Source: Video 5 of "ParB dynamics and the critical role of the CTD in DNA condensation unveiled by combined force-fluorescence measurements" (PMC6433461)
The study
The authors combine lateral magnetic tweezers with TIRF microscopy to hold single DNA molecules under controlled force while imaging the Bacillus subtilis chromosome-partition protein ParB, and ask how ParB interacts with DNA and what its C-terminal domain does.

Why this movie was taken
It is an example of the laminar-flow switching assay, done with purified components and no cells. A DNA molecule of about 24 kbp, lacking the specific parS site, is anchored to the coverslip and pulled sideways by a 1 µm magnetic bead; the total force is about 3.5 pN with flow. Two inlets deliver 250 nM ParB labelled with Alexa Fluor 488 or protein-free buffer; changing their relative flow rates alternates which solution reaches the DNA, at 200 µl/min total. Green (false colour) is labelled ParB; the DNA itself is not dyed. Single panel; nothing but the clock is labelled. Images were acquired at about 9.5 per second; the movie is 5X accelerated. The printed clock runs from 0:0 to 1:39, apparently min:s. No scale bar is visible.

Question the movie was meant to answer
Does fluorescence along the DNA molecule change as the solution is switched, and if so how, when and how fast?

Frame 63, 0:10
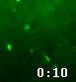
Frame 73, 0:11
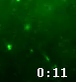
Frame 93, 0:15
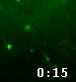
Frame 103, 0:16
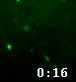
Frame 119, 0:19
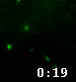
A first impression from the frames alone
ParB occupancy depends on the direction of the switch: the coat outlasts the haze in washout and trails it in reloading. Seen: at about 0:15 to 0:16 the haze has fallen to half or less while most of the coat remains, and the coat halves only near 0:21. On return, at about 1:13, the haze is well up again but the coat is still thin, and it becomes dense only by about 1:17 to 1:20. So the same haze goes with a fuller coat during unloading than during loading. Known: bulk nonspecific binding is cooperative near this concentration (PMC4333373, cited in the notes). Inference: finite dimer lifetimes with neighbour-stabilised binding and slow nucleation would give such a loop. So would protein near the glass lagging behind deeper solution in both directions, which is the main rival.

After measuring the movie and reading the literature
Protein coat lags washout, as binding lifetimes predict
When labelled ParB is washed away, its glow on the one DNA molecule shown fades later than the surrounding haze, but spots off the DNA do the same, re-coating shows no reliable delay, and protein that simply stays bound for some seconds reproduces most of the difference.

ParB binds and leaves DNA without a specific site, and this movie switches the protein off and on once, on one molecule. The first reader noted a fuller coat on the way down than on the way up at equal haze, and suggested cooperative memory.

What counts against it comes first. The reload half is not robust: scaled to their own final plateaus, coat and haze reach half together (frames 457 and 459), and best-fit reload lag is about zero. In Video 1, the one other loading movie tested, coat tracks haze. Two of two spots off the tether loop in the same direction, and the bead-side DNA shows no loop at mid haze. The haze plateau rose from 53 to 76 between legs while near-anchor coat returned to its old level, so optics probably changed (inference), and the display is clipped to black during washout.

What is seen is a loop near the anchor, 52 against 26 at haze 25-35, and a washout lag of about 38 frames. Video 3, the one other washout tested, repeats the lag, with DNA halving at frame 189 and haze at 127; four of four spots there lag as well.

The mechanism is inferred, not seen. Any binder with a finite lifetime outlasts falling solution protein, and a saturable one loads faster than it unloads. A one-site model gives 52.6 against 31.0 where 52.1 against 25.8 is observed, about four fifths of the loop. Bleached DNA recovers over seconds at nearly constant haze, and the paper's off-rate is about 0.1 per second. Against this, cooperative terms lower nominal AIC by 5 to 17 at black offsets 10 and 20, and stabilisation by 42 at zero offset; correlated residuals weaken the former, and the black level is unknown. An earlier fit that showed no gain had not converged. So finite lifetime is supported, slow nucleation is not, and weak neighbour stabilisation is undecided. Slow release near the glass may contribute, and Video 1 has one surface spot that loads late.

The paper's Fig. 3B overlays DNA and background through both switches. There DNA approaches plateau more slowly than background on reload, closer to the first reader than my measurement. The text says the curves differ and that its model omits cooperativity and nucleation. It draws no loop. Its unclipped source data, over nearly two cycles, would be the test; a dye at the same tether and slow ramps are needed for cause.

Conclusion: a real washout lag, an unreliable reload lag, a mostly ordinary explanation, and data already in the paper.

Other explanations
A. Neighbour-stabilised binding and slow nucleation (first reader), about 10% as main cause. For: bulk Hill coefficient 3-4 near 250 nM; nominal AIC gains. Against: no nucleation delay in 0.. of 2 loadings measured, that is neither Video 5 (own-plateau scaling) nor Video 1 shows one; 2 of 2 off-tether spots loop; gains depend on unknown black level. Decisive test, slow ramps or CTD mutants, cannot be run from these movies.

B. Delayed exchange or slow release near the glass, about 15% as main cause, likely contributory. For: off-tether spots outlast haze in washout, Video 5 blob 131 and dot 103 against haze 89 (2 of 2), Video 3 213-219 against DNA 189 and haze 127 (4 of 4). In Video 1 one surface spot trails loading strongly (17 at haze 69, 102 at 96), in favour of slow surface loading, though its jump may be a landing particle. Against: DNA reload lag near zero; Video 5 blob rises before haze (frame 433 against 459). Spots may be ParB aggregates or DNA, so are imperfect controls. A non-binding dye trace at this tether does not exist in the movies; the fluorescein exchange (~6.5 s) is from a separate run.

C. Optical or display artefact alone, about 5%. For: haze plateau 53 to 76, far segment doubling, clipping. Against: washout lag lies within one leg, starts before haze clips and repeats in Video 3.

D. Bleaching. Would shorten coat persistence in washout (inference); not tested.

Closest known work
Nearest, PMC6433461 (source; passages opened): same assay and the same DNA-against-background comparison with the cooperativity caveat. Left as new: only the replot as a loop, on one molecule.
PMC4333373 (passages opened): cooperative nonspecific ParB binding in bulk, Hill 3-4, apparent Kd about 240-275 nM; equilibrium, no direction dependence in the passages read.
PMC3912175 (passages opened): RPA stays on single-stranded DNA after free protein is flushed and exchanges when it is present; different protein and mechanism.
PMC10626269 (passages opened): a short tag can raise ParB loading in a flow-stretch assay; a label caution only.
PMC9242446 (not opened, abstract): ParB recruits further ParB; relevant to rival A.
Searches returned no ParB loading/unloading loop in titles or openings.

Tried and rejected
A check model fits: superseded, the optimiser had not converged and my claim of no gain from neighbour terms is withdrawn; a check refits with both cooperative variants. Amplitude is poorly fixed at offsets of 40 or more. AICeff in a check uses a different effective n per model, so it is not used to rank them. Own-plateau against pre-wash scaling gives opposite answers on reload delay. Bead signal rejected as reference: depends on bead position and height. Video 1 after about frame 175 not used, the tether leaves the sampled line (58 to 13). Not run: slow ramps, other flow rates, CTD mutants, dye at this tether (no such data); digitising Fig. 3B.

